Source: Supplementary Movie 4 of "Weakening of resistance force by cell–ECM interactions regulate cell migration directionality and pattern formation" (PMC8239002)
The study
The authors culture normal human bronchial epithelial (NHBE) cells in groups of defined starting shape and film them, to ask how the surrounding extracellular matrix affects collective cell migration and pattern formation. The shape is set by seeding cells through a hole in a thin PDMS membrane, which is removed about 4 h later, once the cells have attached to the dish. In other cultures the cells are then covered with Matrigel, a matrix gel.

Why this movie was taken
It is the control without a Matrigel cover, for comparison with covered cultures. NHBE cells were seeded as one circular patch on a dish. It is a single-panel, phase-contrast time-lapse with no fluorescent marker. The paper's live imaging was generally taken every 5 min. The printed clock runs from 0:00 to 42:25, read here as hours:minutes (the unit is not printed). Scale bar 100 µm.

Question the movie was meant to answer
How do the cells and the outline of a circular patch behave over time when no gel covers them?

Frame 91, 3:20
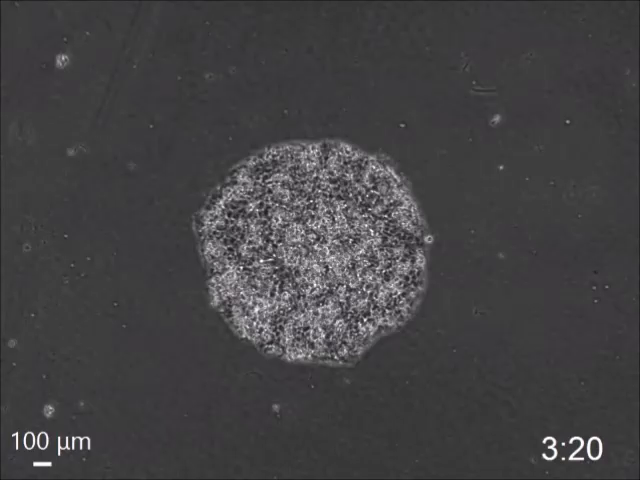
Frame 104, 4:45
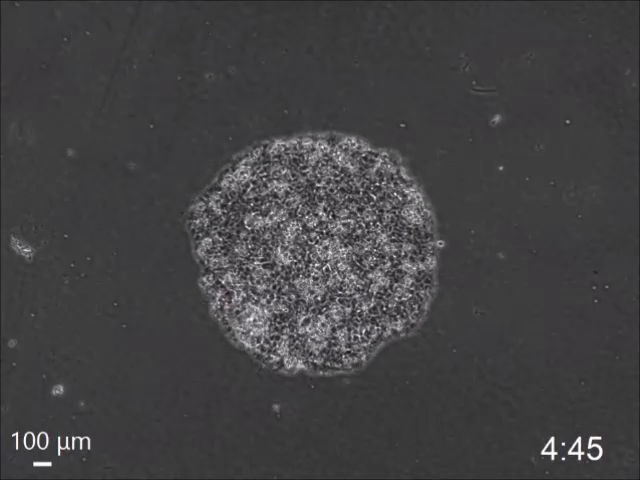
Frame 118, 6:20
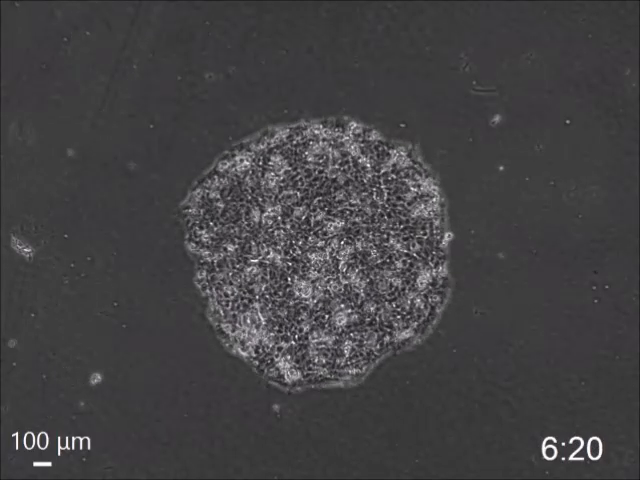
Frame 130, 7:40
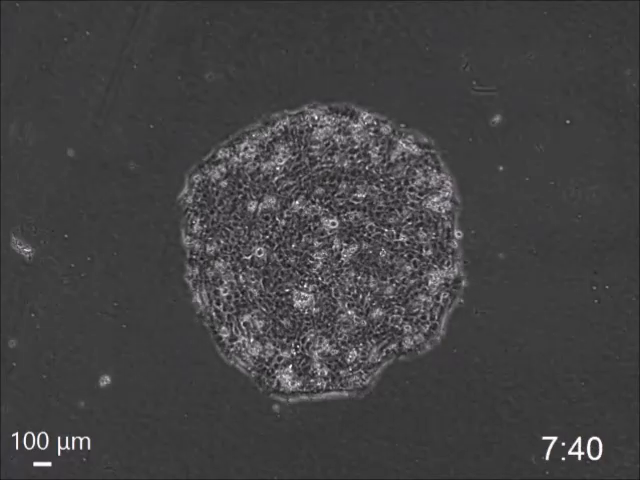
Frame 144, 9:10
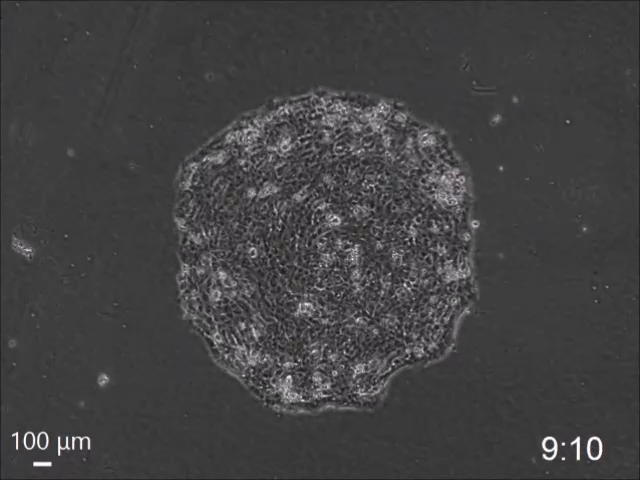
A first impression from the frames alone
The packed disc breaks into discrete, long-lived islands, and the centre clears before the periphery. Seen: the nearly uniform dense disc separates between about 3 and 8 h into many separate islands a few cells to about 100 µm wide. The centre then becomes a flat mosaic while most large islands sit in an outer band and ride with the rim. Several stay recognisable to at least 21 h and some to the end. Inference: if spreading were fed only from the free edge, the rim should thin first and the centre last, so the opposite order is unexpected. Possible causes are cell-cell cohesion condensing piled cells as the monolayer under them stretches, an adhesive subpopulation sorting out, or a thicker rim left by seeding in the hole. Persistence suggests these cells are slow to re-enter the monolayer rather than a reserve that simply flattens.

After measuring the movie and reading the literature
Patch centre thins first because it stretches most
In one film of a crowded disc of human airway cells spreading with no gel over it, the middle stretched about twice as much as the rim in the first nine hours, so the piled cells thinned out in the middle first and stayed densest in a band near the edge.

The observation holds, in one disc. The explanation lacks three tests that cannot be run here: z-stacks of the islands, a second dense uncovered NHBE disc, and any perturbation.

The disc starts almost uniformly bright, its rim no brighter than its centre. It breaks into islands over about 3-8 h, and the contrast inverts near 5 h. By 8 h the ring just inside the rim is 47% bright against 21% in the centre, and by 10.7 h 33% against 10%. Of 153 islands linked at frame 157, 58 reach frame 252 and 25 the end; a mirrored control leaves none at 252. Rim islands did not outlast central ones (21 of 75 against 16 of 32), and the centre keeps small islands, so it is sparse rather than empty.

The reader found the order surprising because spreading was expected to thin the rim first. The flow shows that the interior gains area fastest: 0.183 against 0.051 per hour at 6-9 h, reversing after 13 h. By 9.1 h central material had stretched 3.7-fold and the outer bands 1.5-1.7-fold, while brightness times area fell 17% in the centre and 25-30% outside. The bright layer is thus diluted where the sheet stretches. Island separations, which do not use the flow, agree for frames 118-144 (1.57 against 1.17), and synthetic stretches were recovered. Islands mostly keep their fractional radius.

Several results count against a stronger claim. Flow and islands disagree for frames 144-178, so later flow-based stretch is not trusted. No island check exists before frame 118. Uncovered MDCK clears in the opposite order and its centre stretches less than its next-to-outer ring, but its outermost quarter finally stretches least and its brightness is not conserved. Sparser NHBE in Movie 3 shows no early rim band. Covered NHBE in Movie 5 has one from its first frame, where a seeding rim is plausible.

Untested: why the interior stretches more (relief of crowding inside a stiffer rim is one possibility), whether cohesion forms the islands, and which cells they are.

The paper's Fig. 2d shows the islands without comment, and its text says cells are a thin monolayer by 24 h. Movie 8, the z-stack movie, was not opened. The nearest work, freely expanding MDCK discs with an inward velocity wave and a central density fall, is the same kind of process. This is a new case of a known kind: real, mostly mechanical, of moderate interest.

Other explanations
Thicker rim from seeding: about 7% here. Against: rim no brighter than centre at 0 h. For: Movie 5 starts with a bright rim, and phase shade-off could mask starting thickness.
Outward sorting or chemotaxis of piled cells (the authors' idea for covered cultures): about 13%. Against: median island r/R change only -0.03 to +0.02 overall. For: inner islands shift outward by 0.04-0.06 from frame 130 to 178, although uneven stretch predicts the same. Island tracks start after the inversion, so sorting at 0-7 h is not excluded by them.
Selective insertion, death or shedding in the centre: about 15% as main cause. Against: brightness x area falls no faster in the centre. For: if flow overestimates central stretch late, real central loss is larger. Loose bodies appear outside the edge late.
Cohesion-driven condensation: about 35% as a contributor to island formation, a separate question; not tested. Stretch of a patchy second layer could give the same islands.
Adhesive or slow-to-reinsert subpopulation: cannot tell without markers.
Single layer differing only in contrast: unlikely, as they look like raised clusters of round cells, but no z-stack settles it.

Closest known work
Nearest, opened in passages: PMC7498264 (Heinrich et al. 2020, eLife), freely expanding MDCK discs. Same: a wave of radial velocity reaches the centre and retreats; small tissues show a central density fall between about 8 and 24 h, which the authors test against transport by the measured flow plus growth. Differs: MDCK, nuclear density, a vortex; no piled second layer. Left as new: in one NHBE disc, the piles follow this strain and end as a peripheral band.
PMC4831833 (2016, PLoS One), opened in passages: stencil-released MCF7 and MDCK, edge faster than interior; nothing on piles in the passages read.
PMC11258421 (keratinocyte patterning by adhesion), abstract only: a lead for island formation.
PMC13494834 (confinement pressure memory), abstract only: related.

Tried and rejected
Rejected: splice or drift artefact; brighter starting rim in this movie; chance linking as the source of island lifetimes; the flow method forcing a flat outer profile. Withdrawn from the first version: a three-fold centre/rim difference by 13 h as headline, because island separations do not support the flow after frame 144. First radial-speed script failed and was rerun; first mask had a halo and was tightened. Movie 3 was measured only for its first 6 h, as a boundary line spoils later masks. The patch touches the image border from about frame 218, so later ring values are less reliable.

